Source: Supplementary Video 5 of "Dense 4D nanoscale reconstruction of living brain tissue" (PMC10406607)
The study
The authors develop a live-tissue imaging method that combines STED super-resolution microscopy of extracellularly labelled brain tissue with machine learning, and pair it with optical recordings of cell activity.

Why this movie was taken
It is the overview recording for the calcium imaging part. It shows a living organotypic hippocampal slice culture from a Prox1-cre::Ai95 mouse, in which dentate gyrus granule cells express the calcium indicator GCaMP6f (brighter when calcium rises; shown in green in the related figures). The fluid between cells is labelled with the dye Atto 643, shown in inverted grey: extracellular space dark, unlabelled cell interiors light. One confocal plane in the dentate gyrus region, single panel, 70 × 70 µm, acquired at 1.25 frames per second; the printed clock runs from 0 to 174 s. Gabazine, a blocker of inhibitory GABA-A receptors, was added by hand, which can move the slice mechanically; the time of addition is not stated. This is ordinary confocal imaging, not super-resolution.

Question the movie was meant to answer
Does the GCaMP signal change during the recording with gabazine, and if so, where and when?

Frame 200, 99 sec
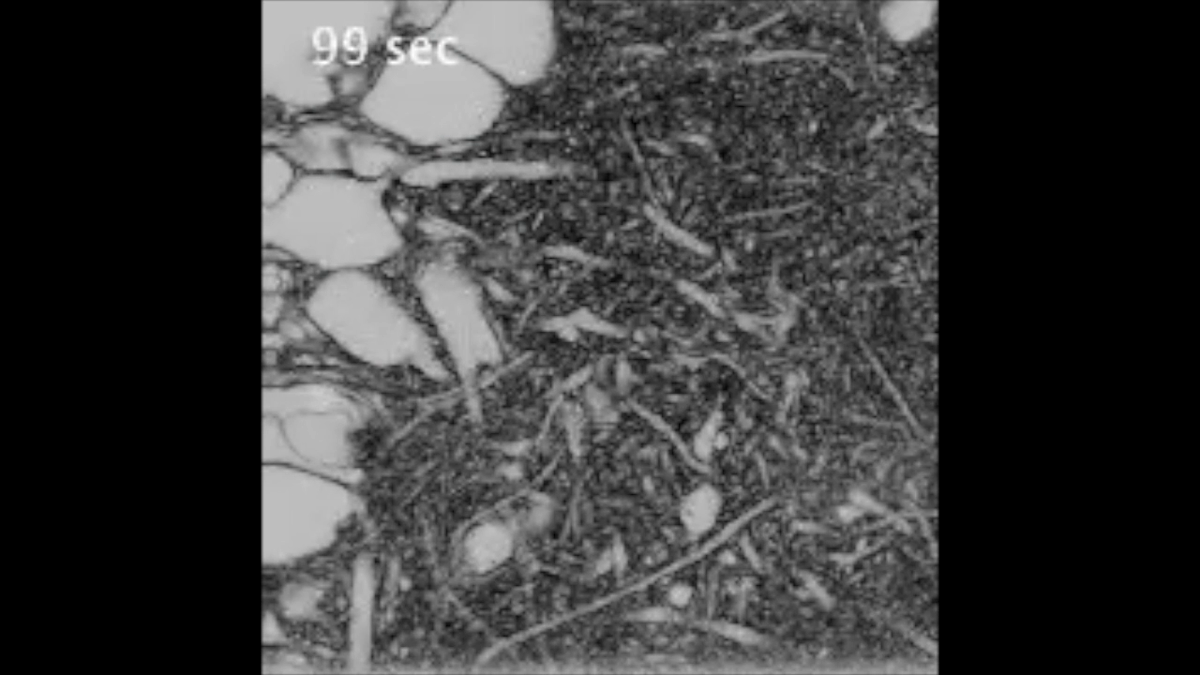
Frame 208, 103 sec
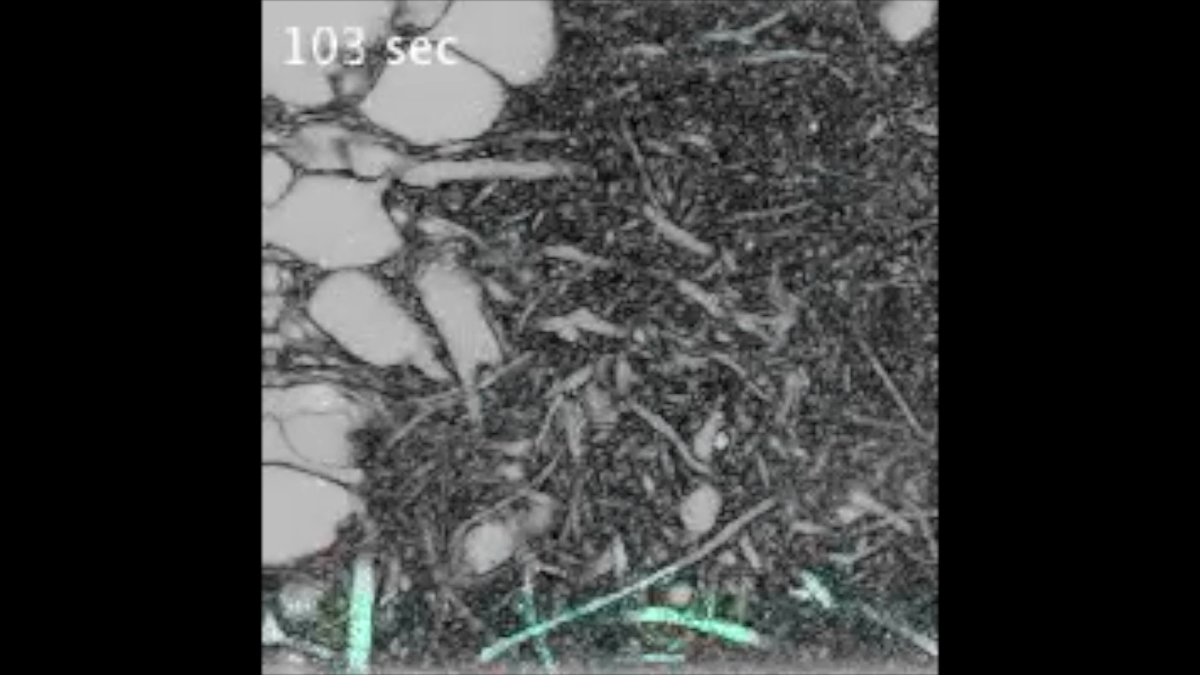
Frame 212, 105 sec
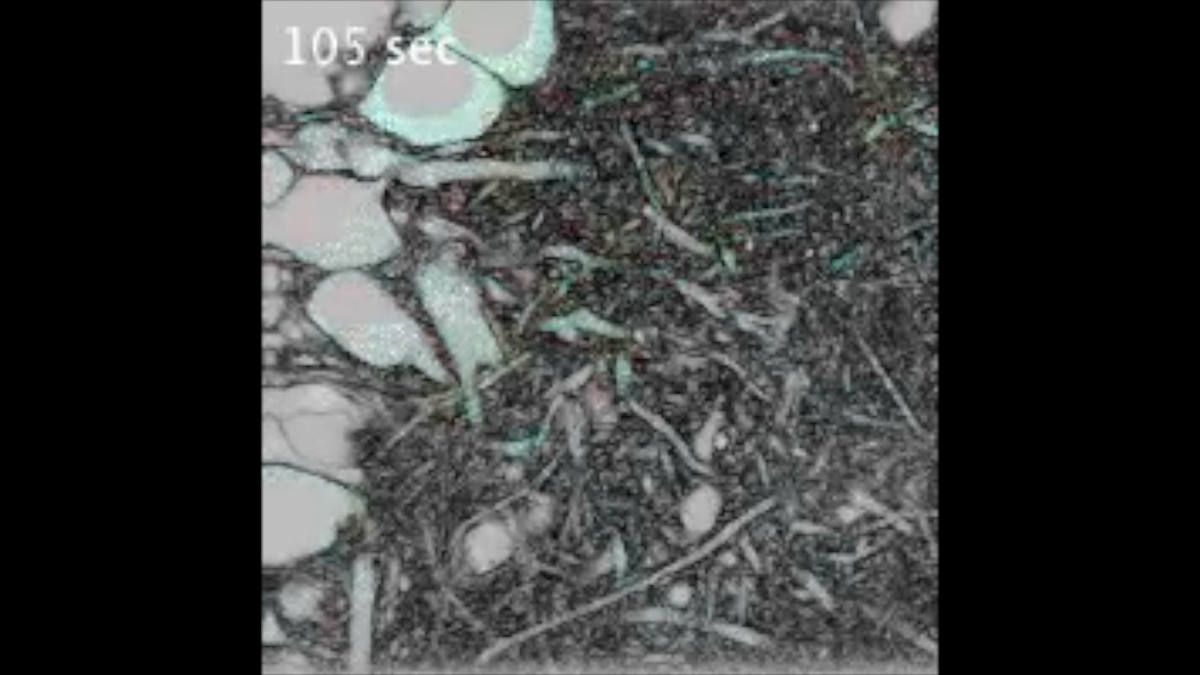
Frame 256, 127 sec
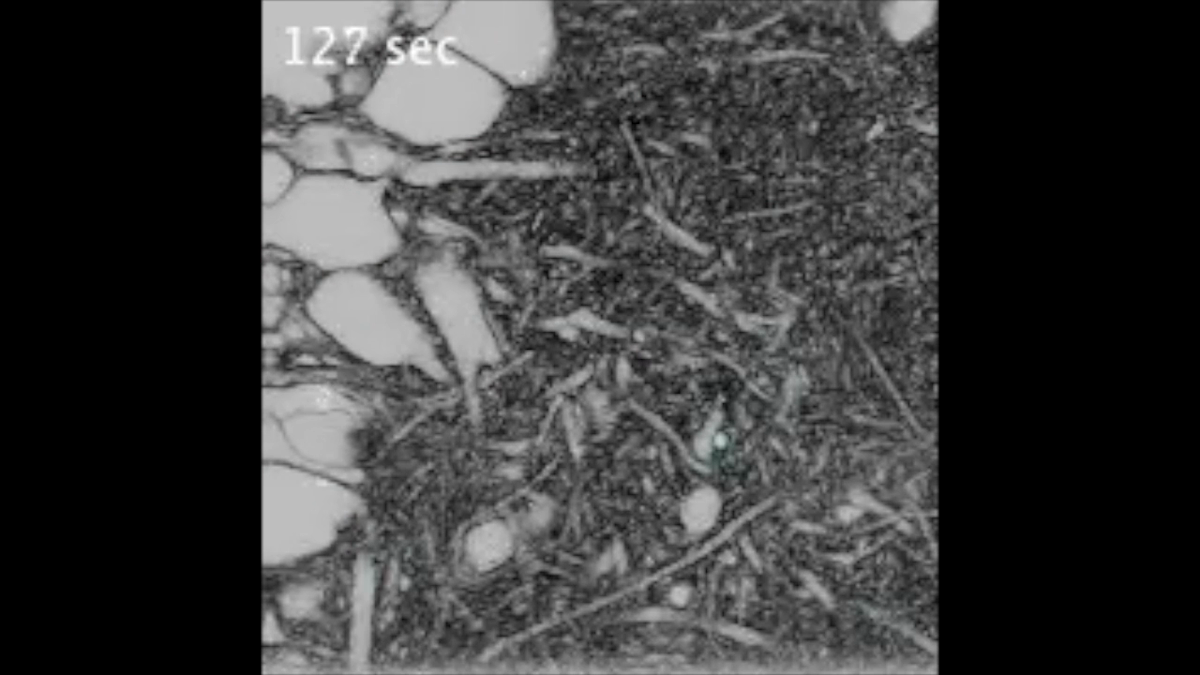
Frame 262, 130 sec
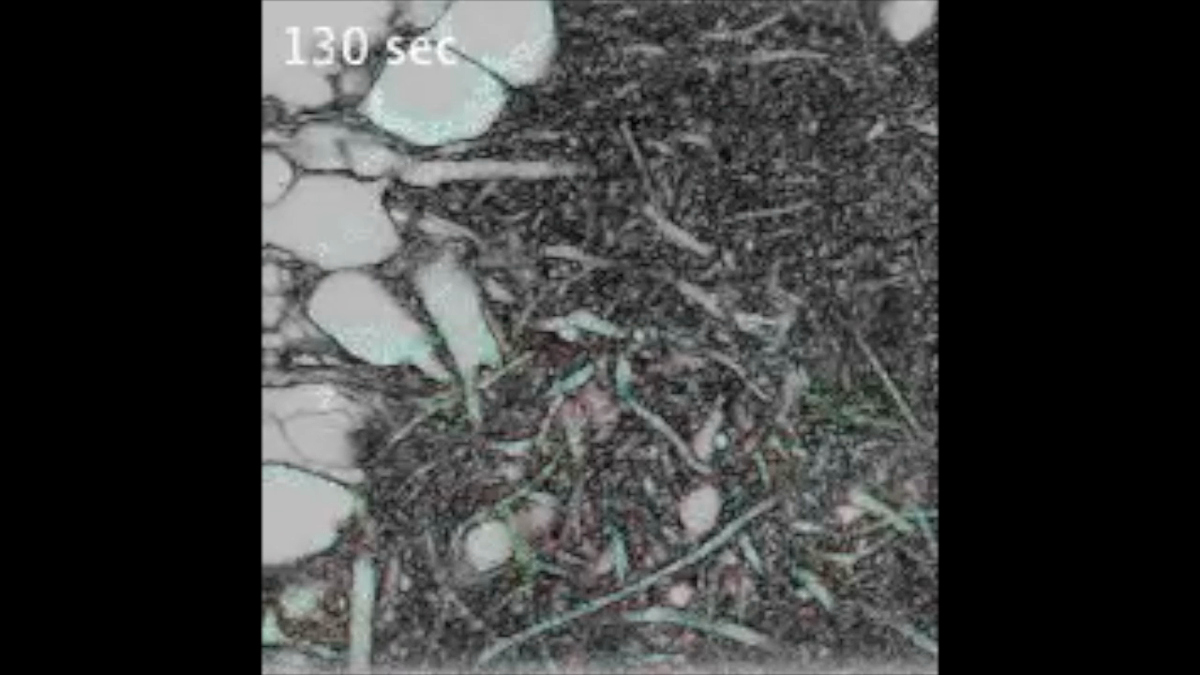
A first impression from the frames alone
One micron-scale site brightens ahead of two network bursts. Seen: this profile brightens at 103 s before the mid-scan onset of the third burst. It brightens again at 127 s, with adjacent tissue, about one scan before the fourth burst, while most neurites and somata stay dark. No lead was seen for the second or fifth burst. Inference: it may be a bouton or dendritic site on an early-recruited path, or it may simply have a low threshold or high indicator level. Two coincidences in one slice do not show that it starts the burst. A repeatable early site would still be useful, because its position on a larger profile could be resolved structurally in the same preparation.

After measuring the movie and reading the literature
Early-lighting spot is probably a compression ghost
A tiny spot that seems to light up just before two of five bursts of brain-cell activity is most likely produced by the video file, which in some small square blocks mixes the next image half-and-half into the earlier one.

In this gabazine recording, granule cells and their neurites flash together in five bursts. The first reader saw one small round profile, beside a pear-shaped one that stays dark, light before bursts three and four. If true, it could mark an early-recruited bouton or dendrite. The decisive test, the raw recording, is not available, so what follows rests on the compressed file.

The brightening is in the file: +20 and +16 grey levels, before 2 of 5 bursts, against at most +6.5 in 114 quiet scans. It does not lead bursts two or five, and in burst one it does not respond at all.

Two observations argue against biology. Two distant spots, one a patch of a soma, brighten early in the same two scans. And in 2 of 2 events the early signal is half of what the same block shows one scan later: share 0.49 and 0.50, r=0.99. In frame 256 the glow stops at a block edge through the middle of the profile; frame 208 offers no such edge.

The rest of the movie shows the same habit. Strongly changing blocks are half-copied in 145 of 2370 cases in scans whose frame number is divisible by four, and in 1 of 3199 otherwise. Frames 208 and 256 are of the first kind. Frames 150 and 286, before the bursts without a lead, are of the second. The pattern of "leads" thus follows the coding rhythm, though with only four usable bursts.

Some results go the other way. Half-copying is uncommon even in averaged scans (18 of 422 and 11 of 398 strong blocks). Overlaid text, a known sharp change, is almost never ghosted: 2 of 344 clock blocks and neither label transition. The right half of the profile in 256 keeps a weaker share of 0.15-0.23. An encoder might prefer averaging where the true image was already intermediate, so a real early signal is not excluded; I give it 6%.

Bidirectional prediction as the cause is inferred. Seen but ordinary: the profile carries the indicator and joins bursts two to five, and bursts begin part-way through a raster scan. Video 6 shows no lead before 3 of 3 bursts, but it also has few half-copied blocks, so it is a weak control. The source passages and the two calcium figures describe no leading site. The nearest paper opened, PMC11601452, treats dentate burst onset electrically and without subcellular sites.

Nothing biological is left as new. Order of activation between neighbouring scans should not be read from this file.

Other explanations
1. True early calcium in one bouton or dendritic profile: about 6%. For: 2 events, both pre-burst, none in 114 quiet scans; text is not ghosted. Against: half share in 2 of 2, block cut in 256, no lead before bursts 2 and 5, other sites doing the same.

2. Sparse weak pre-burst activity at several places: about 3%. For: at least 3 spots brighten in both scans; correlation of 208 with 210 is slightly raised (0.11). Against: all 3 have the same 0.48-0.50 share; 150 and 286 show little (0.05 and 0.04).

3. Noise or drift: about 1%. At this place the rise is about 6-8 SD and no local shift was found. But over the whole field the largest single-scan rises in 208 and 256 (22.2, 21.7) are no larger than in quiet scans (up to 22.0), so only the fixed place and the pairing (18.5 against a maximum of 14.3 in 300 random pairs) stand out.

4. Raster timing: real, and explains sharp fronts at rows about 555 (frame 208) and 315 (258), but not an isolated site lit most of a scan earlier.

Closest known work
PMC11601452 (opened, passages): nearest opened paper. Onset of epileptiform activity in human dentate slices on dense electrode arrays. Same: how dentate bursts start. Differs: electrical, human, low magnesium plus kainate, no subcellular site.

PMC11256220 (opened, passages): 4-AP bursts arising in distal mossy fibre axons. Same: an axon terminal region could lead. Differs: direct recording, potassium-channel block; relevant only if the lead were real.

PMC10406607 (source, opened, passages): same movie, no leading site.

PMC12295784 (abstract only): detecting recompression in video with bidirectional frames; no microscopy. One search found no paper on ghost leads in calcium movies.

Left as new: nothing biological; only a caution about timing from this compressed movie.

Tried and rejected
Noise and motion at the site: rejected. Chance pairing: rejected; this had made the lead look real. Whole-field ghost test: weak, r 0.03-0.11, and on its own did not show the artefact; the block fit did. Text as a positive control: came out against strong ghosting. Video 6 half-copy census on a subset of scans: 30 of 11498 blocks, so its lack of leads says little about the codec. Lingering colour as calcium decay: rejected, since it clears abruptly at frame 122 and at other 60-frame refreshes. A check returned nothing; its main-movie checks were rerun as 37 and its Video 6 check as 38.

